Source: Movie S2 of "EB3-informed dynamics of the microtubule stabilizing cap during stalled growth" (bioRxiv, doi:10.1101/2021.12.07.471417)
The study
The authors grow microtubules from purified tubulin in vitro (no cells) in channels between microfabricated barriers, and film them by TIRF microscopy to study how contact with a rigid barrier affects microtubule dynamics. GFP-EB3, a plus-end binding protein, serves as a marker for the nucleotide state of the tip.

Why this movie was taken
It illustrates the assay with GFP-EB3 present; a companion movie shows tubulin alone. Microtubules grow from stabilised GMPCPP seeds attached to the surface. Magenta: rhodamine-tubulin (15 µM; the seeds also carry rhodamine). Green: GFP-EB3 (20 nM). Single two-colour panel. The barriers are 100 nm high, 15 µm apart, with a transparent overhang of about 1.5 µm that keeps microtubules close to the surface. They are not labelled in the frames; the vertical edges near the left and right sides are probably the barriers. Images were collected every 250 ms; the printed clock (min:sec) runs from 00:00 to 09:10. No scale bar; the camera pixel size was 107 nm.

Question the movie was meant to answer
How do the microtubules and the GFP-EB3 signal behave over time, in the channel and at the barriers?

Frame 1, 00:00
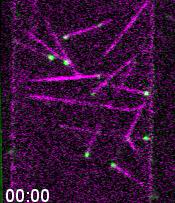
Purified tubulin is polymerising here without cells, motors or other regulators, so the behaviour comes from tubulin, GTP and EB3 alone. GMPCPP seeds, which barely hydrolyse their nucleotide, template growth by GTP-tubulin. From other work, hydrolysis lags behind addition, leaving a stabilising cap at the growing end, and losing that cap triggers catastrophe, the switch to rapid shortening. EB3 exchanges rapidly on cap lattice and binds mature GDP lattice poorly, so a GFP-EB3 comet reports the size and state of the cap. The experiment asks what happens to that cap when a rigid barrier stalls tubulin addition while hydrolysis continues.

The channel is already populated with rhodamine-labelled microtubules in many orientations, so dynamics were under way before the clock started. Several carry compact EB3 spots at one end with little along the shaft, as expected for growing, capped plus ends. Two spots lie close to the probable right barrier, one at the end of a clear filament, perhaps near contact. Other visible ends lack a clear spot; they could be minus ends, seed ends or shrinking plus ends. The brightest filament may include a seed or overlapping microtubules. A single frame cannot separate growth, stalling and shortening.

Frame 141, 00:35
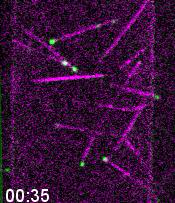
The microtubules are showing dynamic instability: capped plus ends grow slowly, while others lose the EB3 signal and collapse within seconds. Several comets advance about 1–1.5 µm in 35 s, including one leading the upper filament and another following a diagonal filament. Tubulin addition is therefore renewing the EB3-binding cap.

Three microtubules fail in open channel. The steep upper-left one, which crosses the bright horizontal filament, loses EB3 by 00:22 and depolymerises between 00:24 and 00:31. The long mid-channel filament first extends with EB3 at its left end, then loses the signal by 00:29 and over 5 µm of lattice by 00:34. The oblique filament to its right follows the same order. Cap loss therefore probably triggers catastrophe, and no barrier is needed.

On the right, both comets noted earlier cross the visible edge and stop 0.6–0.7 µm beyond it. In the companion movie, microtubules bend and slide along a line about that far past the same edge, so the edge is probably the overhang rim and that line the wall. The lower tip arrives by 00:24, loses EB3 by 00:28, and its shaft is gone by 00:34: a stall, cap loss, then collapse. The upper tip arrives at about 00:34, still marked. Shafts also dim past the rim, so dimming there is not proof of cap loss.

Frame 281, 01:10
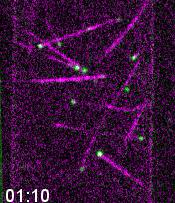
A right-hand microtubule stalls at the probable wall, loses its cap and collapses, while open-channel caps fluctuate and seeds restart growth. Its tip stays about 0.7 µm past the visible edge from 00:35 to 00:47, within roughly 0.1 µm. EB3 flickers there, almost vanishing at 00:38 and returning at 00:42, so some GTP-tubulin may still be added during contact. EB3 is then gone by 00:49, and the shaft depolymerises between 00:51 and 00:56. Hydrolysis probably outran renewal of the cap once addition stalled.

In open channel, the upper filament's comet advances roughly 1 µm in 35 s. The lower filament's comet fades almost completely near 00:52, then recovers and continues growing, so weak EB3 does not commit a tip to catastrophe.

Microtubules that collapsed are growing again from near their old bases. A bright EB3 spot starts down the steep upper-left line at 00:36, another appears at the inner end of the lost mid-channel segment at 00:49 and grows left, and a third starts at the upper end of the oblique line at about 00:50. Both right-edge microtubules also regain EB3 near their bases by 01:09. GMPCPP seeds or residual lattice probably template each restart.

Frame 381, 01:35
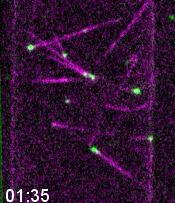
Growing ends keep adding tubulin at a similar pace, while a long-lived cap can still fail abruptly in open channel. Five comets, including the upper filament's and two running almost in tandem, each advance about 1 µm in 25 s; the tandem pair crosses the bright horizontal filament without visible delay.

The steep filament near the bottom gives the cleanest catastrophe so far. Its EB3 dims around 01:27, is still detectable at its full-length tip at 01:31, and by 01:35 most of the shaft is gone. Over 3 µm vanished in about 4 s, so terminal cap loss was probably abrupt, although EB3 had dwindled beforehand. Two EB3-free ends also retreat: the lower right filament between 01:18 and 01:22, and the horizontal one after 01:27, consistent with GDP lattice unravelling.

The comet approaching the right edge nearly fades at 01:22, recovers, and reaches that edge by 01:35. If this is the overhang rim, wall contact still lies ahead.

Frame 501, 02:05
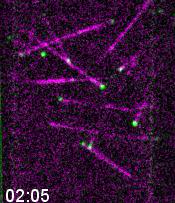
Collapsed microtubules are regrowing, and another fails in open channel beside one that keeps growing. Where the steep filament left a short stub, an EB3 spot appears by 01:50 and creeps down across the lower filament by 02:05. GTP-tubulin has probably reassembled a cap on the stable seed or remaining lattice. One of the two near-tandem microtubules loses its EB3 around 01:46 and about 5 µm of its shaft is gone by 01:52; a bright EB3 spot near its base at 02:00 marks probable regrowth. Its partner keeps its cap and advances, so the two are separate microtubules failing independently. The mid-left tip's EB3 falls by about half around 01:50, recovers by 01:55 and the tip still advances about 0.7 µm.

The bright comet near the right side slows by 01:40, dims by 01:45 and is gone by 01:55 along with its faint shaft. It stops about 1 µm short of the visible edge, so wall contact is unlikely, and the cap probably eroded as addition faltered.

The tip that reached the right edge is now about 0.6 µm beyond it, still weakly EB3-marked and close to the probable wall. It covers less distance than the 1.2–1.5 µm gained by the fastest open-channel tips, but it is still advancing, so this is not yet a stall.

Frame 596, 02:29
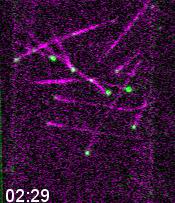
The tip that passed the right edge runs the sequence expected of an end stalled at the barrier: loss of addition, loss of cap, then collapse. It reaches about 0.65 µm past the edge by 02:06 and stays there; its weak EB3 is gone by 02:13, and the shaft disappears between 02:17 and 02:20. Hydrolysis probably outpaced renewal of the cap. It is the third stall in the same narrow zone past this edge, which matches where microtubules slide along the barrier in the companion movie, so wall contact is likely.

Open-channel failure continues: the lower oblique filament loses EB3 at its upper-left end by 02:17, shortens from there by about 2 µm in 4 s, and is gone by 02:25. The regrowing microtubule that crossed it keeps its cap and advances about 0.7 µm, so the collapse did not spread.

Elsewhere, the steep upper-left tip and the surviving diagonal tip, now following one line, each gain 0.9–1 µm. The short filament's comet near the right side nearly vanishes at 02:13, then recovers by 02:24 with little net growth, so a slowed tip can rebuild its cap. The upper filament's left tip is nearing the left edge, still capped.

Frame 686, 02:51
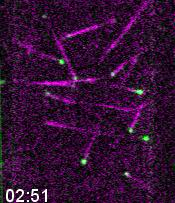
A microtubule that stops near the left edge, short of the wall, loses its cap and collapses, while another fails in open channel. The upper filament's left tip makes no clear advance after 02:29, about 0.4 µm inside the visible edge; its EB3 fades by 02:36 and is gone by 02:40. Nearly 6 µm then depolymerises by 02:51. If the wall lies 0.7 µm or so past the edge, as on the right, contact did not cause this. The part that remains carries EB3 at its own left end, so a second microtubule lies along the same line.

From 02:42, an EB3 spot appears beyond the left edge and moves steadily outward to the margin of the field by 02:51. It is therefore not an end stalled against the channel wall.

The diagonal's leading tip loses EB3 between 02:29 and 02:36, then shortens by several micrometres. The steep neighbour stays capped and gains about 0.9 µm, so these are separate microtubules failing independently.

Other comets grow 0.5–1.2 µm. Two appear near the lower right, from about 02:30 and 02:38, at the bases of the oblique and right-edge microtubules that had just collapsed, so stable seeds have probably restarted growth.

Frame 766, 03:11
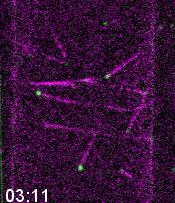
Several tips slow or weaken together, and the microtubules that fail do so in open channel. The lower-right comet gains about 0.5 µm and reaches the right edge by 03:06. It dims as it passes under the rim, where weaker illumination also dims its shaft, but it is still growing and the shaft is intact. The tip above it slows about 0.7 µm short of the edge and its EB3 dwindles, yet its shaft persists, so a weak cap can outlast slowed addition.

The steep upper-left microtubule hardly advances after reaching the horizontal one, loses EB3 by 03:08, then shrinks over 2 µm. That crossing may have obstructed it, though earlier tips passed freely.

The second microtubule of the upper filament loses its EB3 by about 02:57 and depolymerises over 4 µm by 03:05. A new EB3 spot near its base from 03:07 probably marks regrowth from the seed. The EB3-free upper-right diagonal also disappears, shortening from its far end, as expected of unravelling GDP lattice. Elsewhere, capped tips still grow 0.7–1 µm.

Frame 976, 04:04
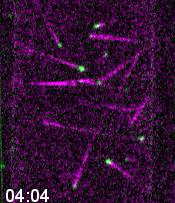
Two microtubules stop at the right barrier, and each loses visible EB3 before it fails. The lower one stops growing about 0.7 µm past the visible edge, at the probable wall, by 03:24. Its EB3 is gone by 03:30, yet the shaft stands until about 03:42 and is lost by 03:44. A small cap remnant, below detection here, probably held the lattice for those 12 s. The one above regains EB3 by 03:16, reaches the edge by 03:32 and stops at the rim; weak EB3 lasts until about 03:41, and the shaft depolymerises between 03:46 and 03:51. Why it halts at the rim is unclear.

In open channel, steady tips add about 2 µm in 53 s. The tip below the bright horizontal filament grows more slowly, with flickering EB3, and its shaft is lost between 03:59 and 04:02. In the upper channel, one EB3 spot moves about 0.7 µm, vanishes by 03:46 and reappears near its origin by 03:50, probably renewed growth from the same seed. A new comet by 04:02 near the right edge marks the same kind of restart for the lower microtubule. The long filament that appears in the upper channel by 04:04 probably swung into the TIRF illumination.

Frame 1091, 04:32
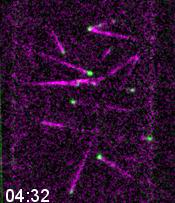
Most growing microtubules are rescuing weakened caps rather than going to catastrophe. The mid-left diagonal shows this best: its EB3 dims from 04:08 and is nearly gone at 04:18, when the tip pauses with its shaft end still visible, then returns brightly by 04:23 as growth resumes. Enough GTP lattice probably remained to hold the end. The steep upper-left tip also loses EB3 at 04:13 and regains it by 04:18. Steady tips add about 0.7–1.1 µm in 28 s.

The comet approaching the right edge fades at 04:23 but arrives strongly EB3-marked by 04:28. It barely advances by 04:32, too briefly to call a stall. Its short shaft starts about 1 µm inside the edge, so it probably grows from its own seed there.

A seed in mid-channel has also restarted: an EB3 spot appears from 04:20 at the base of the mid-left filament that has just collapsed, and begins to grow left.

Not every change is assembly. The upper horizontal filament's left end swings about 0.7 µm onto the topmost comet between 04:28 and 04:32. The EB3-free oblique filament near the right edge vanishes by 04:08, through depolymerisation or leaving the illumination.

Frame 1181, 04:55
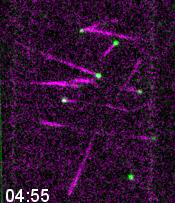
Cap loss precedes three open-channel catastrophes, while a tip just beyond the right edge keeps a weak cap and goes on growing. The lower-right filament's EB3 dims by 04:40 and is gone at 04:44 with the shaft still long; nearly 4 µm then depolymerises by 04:48. A bright EB3 spot near its base by 04:55 suggests that GTP-tubulin has restarted growth from the seed. The steep upper-left microtubule loses its cap over 04:44–04:48, shrinks by 04:51 and is gone by 04:55. The upper-right diagonal, whose lower-left tip met the bright horizontal filament with only faint EB3, loses that signal and then about 6 µm of lattice by 04:49. The steeper shaft that shares its upper end was already visible beside it, so that is a second microtubule.

The right-edge tip passes the edge and creeps about 0.4 µm in 23 s while steady tips gain 0.8–1 µm. Its EB3 and its shaft both look dimmer under the rim, so the weak comet reflects lower illumination as well as slower addition; this is not a stall.

The short upper filament regains EB3 from 04:36 and grows.

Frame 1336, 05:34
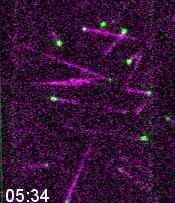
Seeds and residual lattice are supporting new growth where microtubules recently collapsed. The lower-right EB3 spot advances about 1.6 µm and trails a visible shaft by 05:21, supporting regrowth; its cap then fades, almost vanishing by 05:34. From 05:08, another comet grows about 1.3 µm where the steep upper-left microtubule was lost, and a third grows down-left from 05:02 near the upper end of the steep right-hand shaft. The bottom oblique filament's lower end also acquires EB3 and extends.

The short upper filament slows and dims as it reaches the horizontal microtubule (05:08–05:21), then brightens and crosses it. The crossing may have briefly hindered addition, but the cap survived.

At the right edge, the lower tip reaches the probable wall, about 0.65 µm past the edge, by 05:05 and stops. Its EB3 weakens but is still detectable at 05:13, and the shaft is gone by 05:17, so a stalled end can fail before its EB3 has fully decayed. The lower-left filament's leftmost 2 µm is lost at the same time, but a comet restarts at the right-hand base by 05:26, so these are separate microtubules. Another comet farther right moves toward the channel, perhaps from beyond the barrier.

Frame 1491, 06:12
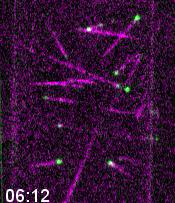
A halt at the right edge again runs from cap erosion to collapse, and the seed then restarts growth. The short right-hand microtubule gains about 0.4 µm to the edge and stops by 05:47 as its EB3 fades. By 05:53 EB3 is undetectable though the shaft remains; the shaft is gone by 06:00. A bright spot at its base by 06:06 suggests a new GTP cap formed within seconds.

The next tip down keeps adding tubulin to about 0.6 µm past this edge, but its EB3 dims. Weaker illumination there could contribute, so dimming alone is not proof of cap loss. Opposite it, the comet from farther right travels about 1.4 µm toward the channel and reaches the visible edge, straight across the line where channel tips stop. It therefore probably lies over the barrier rather than in the channel.

In open channel, fast tips add 1.5–2 µm. The lower-right and lower-left caps recover from near-loss. The steep upper-left tip and the upper horizontal filament's left end lose most or all of their EB3, yet both shafts persist, probably on small residual caps.

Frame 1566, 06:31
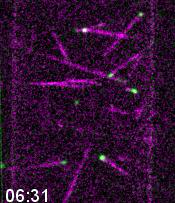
Caps reach opposite outcomes within the same few seconds. The short mid-left filament, weakly EB3-marked at 06:16, has lost both EB3 and most of its shaft by 06:19 and is gone by 06:22. An EB3 spot near its base at 06:31 suggests regrowth from the seed. The steep upper-left tip instead regains EB3 by 06:19 and reaches the diagonal microtubule, then loses it again by 06:28 with its shaft intact; the crossing may hinder addition, but that cap was already unstable.

The tip past the right edge reaches the stopping line, about 0.65 µm beyond it, by 06:14 and stalls there. Its EB3 fades from 06:18 and is gone by about 06:24, yet its shaft still stands at 06:31. This fits cap erosion during barrier contact, with too little EB3 left to see but enough cap to hold the lattice.

Well-capped tips still grow, the lower-right one by about 1.1 µm. The lower-left cap dims and recovers. From 06:28, EB3 appears about 1 µm beyond the left edge, on a line with the lower-left filament, where comets have started before; it is probably new growth from near or beyond that barrier.

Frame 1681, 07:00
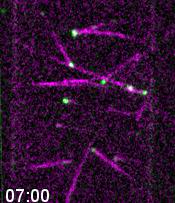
Weakened caps are again splitting between rescue and collapse. The upper-right diagonal's tip grows about 0.6 µm, dims by 06:50 some 0.7 µm short of the right edge, and then its shaft is lost down to the horizontal microtubule by 06:55 and entirely by 07:00. Roughly 6–7 µm depolymerises in about 10 s, with wall contact unlikely. The microtubule stalled past the right edge finally fails too: its bare shaft stands until about 06:43 and is gone by 06:46, some 20 s after its EB3.

Two tips crossing the long diagonal survive. The right-hand one nearly loses EB3 there at 06:50–06:55, then recovers just beyond it; the steep upper-left tip flickers but creeps across. Crossing may slow addition, but these residual caps could be rebuilt.

The mid-left spot brightens, advances about 1.2 µm and trails a faint shaft, supporting regrowth from its seed. The tandem-like pair nearing the right edge gains 1–1.2 µm. The lower-left and lower-right caps dim by 07:00 with shafts intact. The EB3 spot beyond the left edge moves about 1 µm inward by 06:50, at the pace of a growing plus end, then fades by 07:00 near that edge.

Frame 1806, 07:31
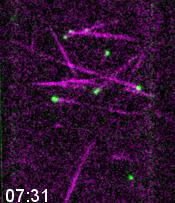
Microtubules are rebuilding faltering caps, collapsing after cap loss, and restarting from their seeds, all within 31 s. The lower-right tip keeps EB3 until 07:10 and has lost it by 07:16 with its shaft intact; over 5 µm of lattice is gone by 07:21. A bright EB3 spot at its base by 07:31 probably marks a new GTP cap. The lower-left filament loses nearly all of its 4–5 µm between 07:05 and 07:10. Near the right edge, a new cap on the seed of the microtubule that stalled earlier lasts only from 07:03 to about 07:16, after some 0.2 µm of growth, so a young cap can fail well away from the wall.

The leading tandem tip grows about 0.7 µm to the right edge by 07:16 and then stops. Its EB3 weakens by 07:21 and is undetectable by 07:26, yet the shaft still stands at 07:31, again consistent with cap erosion preceding failure. Its partner's EB3 flickers but returns after about 0.9 µm of growth.

The down-left tip below the horizontal filament nearly loses EB3 at 07:16, then recovers, gaining about 1.3 µm overall. The steep upper-left tip completes its crossing, then loses EB3 near the horizontal microtubule. A comet appears from 07:10 at the base of the upper-right diagonal that collapsed by 07:00 and advances about 0.5 µm, so its seed has probably restarted growth.

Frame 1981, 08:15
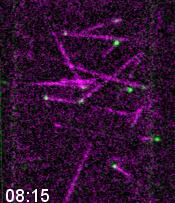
Stalled growth again erodes a cap before the lattice fails. The leading tandem microtubule, EB3-free at the right edge since 07:26, still stands at 07:38 but is gone by 07:46, so it outlasted visible cap loss by at least 12 s. A new EB3 spot near its former line from 08:00 probably marks regrowth. Its partner creeps about 0.6 µm and dims short of the edge, yet its shaft survives, probably on a small residual cap.

In open channel, the topmost filament's left tip grows to the steep upper-left microtubule by 08:00, loses EB3 by 08:08 and has retreated about 2 µm by 08:15. The steep tip itself regains EB3 and crosses the horizontal microtubule, while the mid-left cap nearly vanishes around 07:53, then recovers.

The lower-right and upper mid-channel comets grow about 2 and 1.5 µm, trailing shafts that support regrowth. Another comet, flickering, passes the right edge by about 0.5 µm, still growing. The EB3-free shaft nearby appears too quickly for assembly, so it probably swung into the illumination.

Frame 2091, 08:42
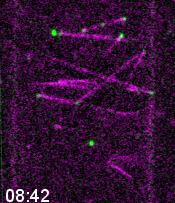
Stable seeds are renewing growth shortly after full collapse, and another microtubule stalls at the right wall and fails. The bottom oblique microtubule, without EB3, shortens from its lower end and loses over 6 µm by 08:29; a bright EB3 spot near its former upper end by 08:38 probably marks a new GTP cap. The steep upper-left tip has lost EB3 by 08:20; its lower segment is gone by 08:24 and its remaining shaft by about 08:31. EB3 appears near its base by 08:42. The long diagonal, sharing that bend, now lies straight, so it may have been pinned there.

The tip past the right edge stops about 0.65 µm beyond it by 08:17. Its EB3 decays over the next few seconds and is gone by 08:22, but its shaft stands bare until about 08:36 and disappears by 08:40. This is the same order as in its earlier contacts: stall, cap erosion, a lag, then collapse. The diagonal's right tip grows about 1 µm to that edge, then dims.

In open channel, the comet beneath it nearly fades, recovers, then fades again. The lower-right cap disappears by 08:38 with its shaft intact, while another tip crosses the upper horizontal filament, still capped.

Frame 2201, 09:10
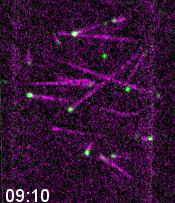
Microtubules are still cycling through growth, cap loss, collapse and reseeding as the movie ends. The tip that had crossed the upper horizontal filament loses EB3 by 08:52 with its shaft intact, and the shaft is gone by 08:56. An EB3 spot near its base by 09:06 probably marks a new GTP cap. The comet beneath the long diagonal similarly brightens, vanishes with its short shaft by 08:54 and returns about 1.3 µm back by 09:06, at its seed.

Steady tips add about 1 µm, including the bottom oblique microtubule, which now trails a short shaft. The lower-right cap recovers, advances, then dims again.

The diagonal's right tip creeps roughly 0.7 µm past the right edge, dim but still growing, and at 09:10 has just reached the line where earlier tips stopped; whether it stalls cannot be seen. The rim itself therefore does not always stop assembly. The stalled microtubule below has regrown from its seed since 08:51 and reaches the rim at 09:10, still strongly EB3-marked.

Overall, visible EB3 loss usually comes just before collapse in open channel. At the wall, tips stop, EB3 decays, and collapse follows after a variable lag.

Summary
Tubulin, GTP and EB3 alone sustained dynamic instability throughout. GTP-tubulin addition renews the cap that GFP-EB3 reports, while, from other work, hydrolysis erodes it. Capped tips mostly grew at about 1.5–3 µm/min. Cap signals often fell nearly to nothing and recovered, as in the mid-left diagonal (04:18–04:23). When caps failed, the lattice collapsed fast: the steep bottom microtubule lost over 3 µm in about 4 s (01:31–01:35), and the lower-right one lost over 5 µm in about 5 s (07:16–07:21). EB3 spots then reappeared at the same bases again and again (00:49, 02:00, 04:20, 04:52, 07:10, 07:27, 09:05), as expected if stable seeds restart growth. At the right barrier, one short microtubule reached the probable wall six times from the same base (00:24, 02:06, 03:24, 05:05, 06:14, 08:17); each time it stopped, lost EB3 and collapsed. A few filaments appeared or vanished too quickly for assembly, so they probably moved through the TIRF illumination.

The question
The movie answers this largely, for one barrier. In the channel, growing ends carry compact EB3 comets that fluctuate, and visible EB3 loss precedes collapse, usually by no more than 3 s. At the right barrier, tips pass the visible edge, where EB3 and shaft both dim under what is probably the overhang, and stop 0.6–0.7 µm beyond it. Seven arrivals ended within about 0.1 µm of the same line, and in the companion movie microtubules bend and slide along a line about that far past the edge, so this is very probably the wall. After arrival EB3 became undetectable in roughly 4–14 s, and collapse came about 8–30 s after arrival. This fits hydrolysis outpacing renewal during stalled growth. Many free growth episodes lasted 50–190 s, which suggests contact shortens microtubule life, as reported for rigid barriers elsewhere (PMC6035287), but these few events come mainly from one microtubule. Three other tips halted at the rim itself (03:32, 05:46, 07:19) and also lost EB3 and collapsed; why they stopped there is unclear. No clear wall contact was seen on the left: the upper filament's tip failed short of the wall (02:29–02:51).

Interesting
First, the lag between visible EB3 loss and collapse at the wall varied from about 2 to 20 s (05:13–05:17; 03:30–03:42; 06:24–06:44; 08:22–08:37). From other work with a yeast EB protein, sudden tubulin removal is followed by catastrophe after several seconds, at about 29% of the starting EB signal (PMC4829430). A small remnant cap, below detection in the dim zone, may hold the lattice here. I am confident in the lag, less in its cause. Single-molecule EB3 imaging at stalled tips could test it.

Second, weak EB3 did not commit tips to catastrophe (00:52, 04:18, 07:16), and one stalled tip regained EB3 during contact (00:38–00:42). Caps may recover when addition briefly outpaces hydrolysis. The recoveries are clear, but focus changes could mimic some. Tracking tip position and EB3 together, with a label-independent method such as interference reflection, would separate these.

Third, some tips slowed or dimmed where microtubules cross (05:08–05:21; 06:19–07:00), although others passed freely (01:16–01:35). A neighbouring filament might act as a soft obstacle. Confidence is low. Comparing growth and EB3 intensity at many crossings with matched uncrossed positions, using height-sensitive imaging to identify real contacts, would test it.

